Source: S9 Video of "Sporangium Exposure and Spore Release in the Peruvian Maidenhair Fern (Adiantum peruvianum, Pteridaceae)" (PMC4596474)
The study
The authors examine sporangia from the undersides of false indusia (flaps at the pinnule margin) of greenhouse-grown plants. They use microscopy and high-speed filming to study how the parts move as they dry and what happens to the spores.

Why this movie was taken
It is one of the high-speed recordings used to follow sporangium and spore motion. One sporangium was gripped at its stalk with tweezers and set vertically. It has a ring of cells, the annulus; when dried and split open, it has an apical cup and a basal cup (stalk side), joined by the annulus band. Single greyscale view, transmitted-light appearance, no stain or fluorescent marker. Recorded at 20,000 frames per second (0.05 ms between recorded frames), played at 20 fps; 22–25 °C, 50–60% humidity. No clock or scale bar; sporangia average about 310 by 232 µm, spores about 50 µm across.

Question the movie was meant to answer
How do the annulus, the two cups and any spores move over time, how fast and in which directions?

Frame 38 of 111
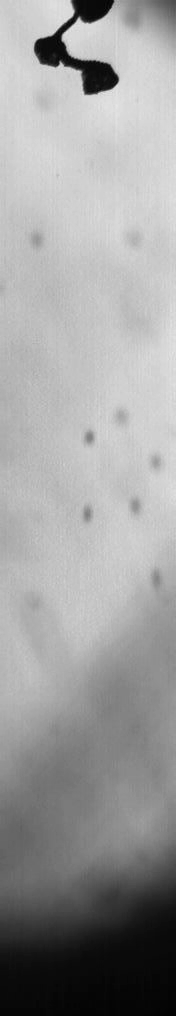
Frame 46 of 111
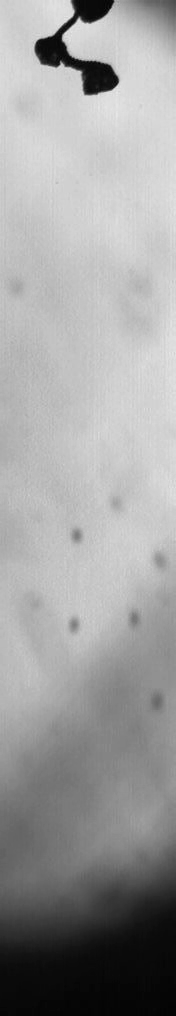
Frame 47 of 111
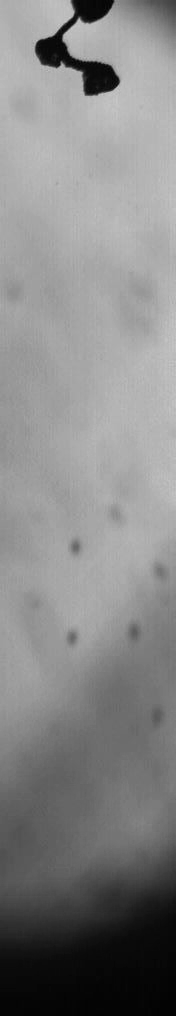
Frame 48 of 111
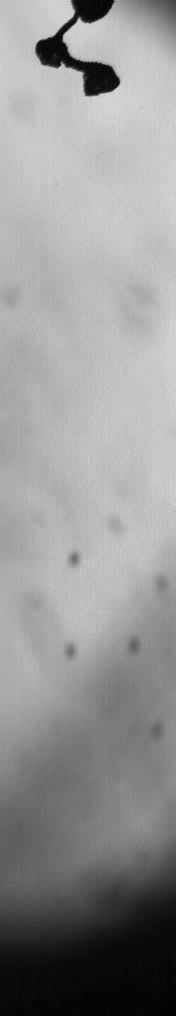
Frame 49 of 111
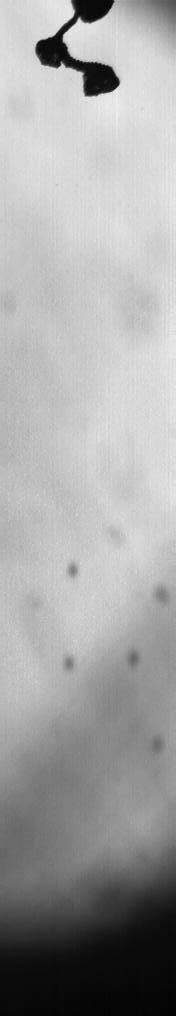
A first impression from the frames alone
Specks much smaller than spores keep drifting for milliseconds and may trace air set moving by the shot. Seen: the notes call the late open field empty or static, but the close-ups show at least two tiny faint specks moving steadily. One enters near frame 38 on the apical-cup side and is followed to about frame 111, moving away from the sporangium and sideways. A second is visible from about 47 to 85, moving almost straight away and somewhat faster. A third similar dot appears outside the close-up, nearer the basal-cup side (about 41 to 111). Each is at most about a third of a spore width. Each moves roughly 0.1-0.15 spore widths per frame, order 0.1 m/s if a spore is 50 µm, with little slowing over about 2-3.5 ms. Known: drag time scales with diameter squared, so a compact particle of about 10 µm and water density would stop in still air within a fraction of a millisecond, and its settling speed is only millimetres per second. Inference: the specks are probably carried by moving air, either a wake dragged along by the spores and sweeping cup or a room draught. They could be wall fragments, spore-coat debris, tapetal granules or dust. A wake lasting milliseconds could help carry slower spores.

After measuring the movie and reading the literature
Tiny debris seems carried by fern-shot air
In one filmed fern shot, nine specks roughly 7 micrometres wide appeared after firing and were still moving at about a tenth of a metre per second more than four milliseconds later, too long for such grains to coast in still air, so moving air probably carried them, though whether the shot itself moved that air was not tested with a control.

A fern sporangium is a catapult: its annulus snaps, one cup sweeps round, and spores about 50 µm across fly off. The first reader noticed much smaller specks still drifting after the spores had gone.

What is missing comes first. No speck is visible before the shot and no empty sporangium was filmed, so these movies cannot prove that the shot, rather than a draught, moved the air.

The specks are real, and there are more than three. Nine can be followed in S9. Absorption in S9 and direct size in S6 both suggest about 7 µm or slightly less. Specks also follow firing in S10 and S6, two of four other movies opened. Their material is unknown.

The reader said they hardly slow. In fact 8 of 9 slow about twofold or more over 3 ms, then all nine continue at 0.07-0.13 m/s. A 7 µm water-density grain should lose its own momentum in about 0.15 ms, three frames. Spores in the same movie slow over 4-5 ms, as drag theory predicts at 20,000 fps. Coasting specks would need stopping times as long as spores, in 9 of 9 fits. Six of nine also turn from left to right; one is within error and two move right throughout. Coasting grains cannot turn back. The S9 specks were probably riding moving air.

What moved that air is inference. Speeds differ with place, slow at the edge and near the sporangium and fastest farthest along; one uniform drift is rejected. A rough momentum budget, with spore number assumed, allows a puff or wake from spores and cup. I favour that at about 70%.

Several results cut the other way. The late plateau in S9 looks like what a draught would leave. A power-law decay fitted no better in 8 of 9. The S6 speck slows, and drops at nearly gravity's rate, as a grain of about 27 µm would; only its measured 7 µm argues for air. Of two S10 specks, one slows without reversing and one shows no clear slowing.

In the parts read, the paper and its Figs 2, 7 and 8 show spores, cups and large fragments but no specks or moving air. The nearest paper opened lists vortex rings for Sphagnum and catapults for ferns. A fern case was not found in the searches. Fine powder filmed before and after firing, with loaded and empty sporangia, would settle it.

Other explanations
1. Room draught or convection carrying the debris (about 20% as main cause; some contribution likely). For: nonzero plateau in S9; shared late rightward drift near 0.1 px/frame in most specks; authors could not exclude convection currents in another test. Against: 8 of 9 slow about twofold or more and speeds differ with place. A steady uniform draught alone is excluded; a sheared or changing one is not.
2. Coasting of larger or denser grains (about 7%). For: the S6 speck moves like a grain of about 27 µm, with near-gravity downward gain. Against: that speck measures 7 µm; in S9, 6 of 9 reverse sideways and none stops.
3. Gravity alone (under 3%). Drag-free fall for 4 ms gives only 0.04 m/s and cannot slow a falling speck.
4. Compression, sensor dust or noise (under 2%). Specks move smoothly for 60+ frames, are absent before firing, and one is sharp in S6.
5. Wrong frame rate (under 3%). Brightness dips about every 32 frames are unexplained, but spore stopping time fits 20,000 fps.
6. Electrostatic forces (about 5%). Could bend paths; untested.

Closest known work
PMC9039801 (opened at matching passages) is the nearest paper opened: a review of high-speed video of plant dispersal. It cites vortex rings carrying Sphagnum spores (Whitaker & Edwards 2010) and, for ferns, only catapult mechanics in the passages returned. Same: discharge sets air moving. Differs: gas-driven capsule in moss; here a mechanical catapult. Left as new: debris tracks suggesting air motion in one fern shot.
PMC4596474 (opened): the source paper; spores and cups only.
PMC9100820 (opened): Pteris sporangium development; no match for orbicules or globules, so debris identity stays open.
PMC2528943 (listing only): fast fungal discharge; not opened.
Roper et al. 2010, fungal spores making a cooperative wind: from memory; PMC2951449 tried, not in the open collection, so unchecked. Possibly the nearest in physics.
Searches found no fern air-flow measurement.

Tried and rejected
Draught test before firing: impossible, no specks in frames 1-11. Power-law puff decay: worse in seven tracks, equal in one, better by 0.01 px in one, so no decay law is claimed. S6 as independent kinematic proof: dropped, since its motion fits coasting of a bigger grain. Entrained slow spores: the S10 spore under the basal cup gains speed around frames 26-30 while still touching the cup, and later falls near terminal speed. Automatic S10 tracks near y 950 are dark-edge noise; two others are really spores, with early links through the cups. S12 as longer-time check: too few specks. All calls are used, so no further test could be run.

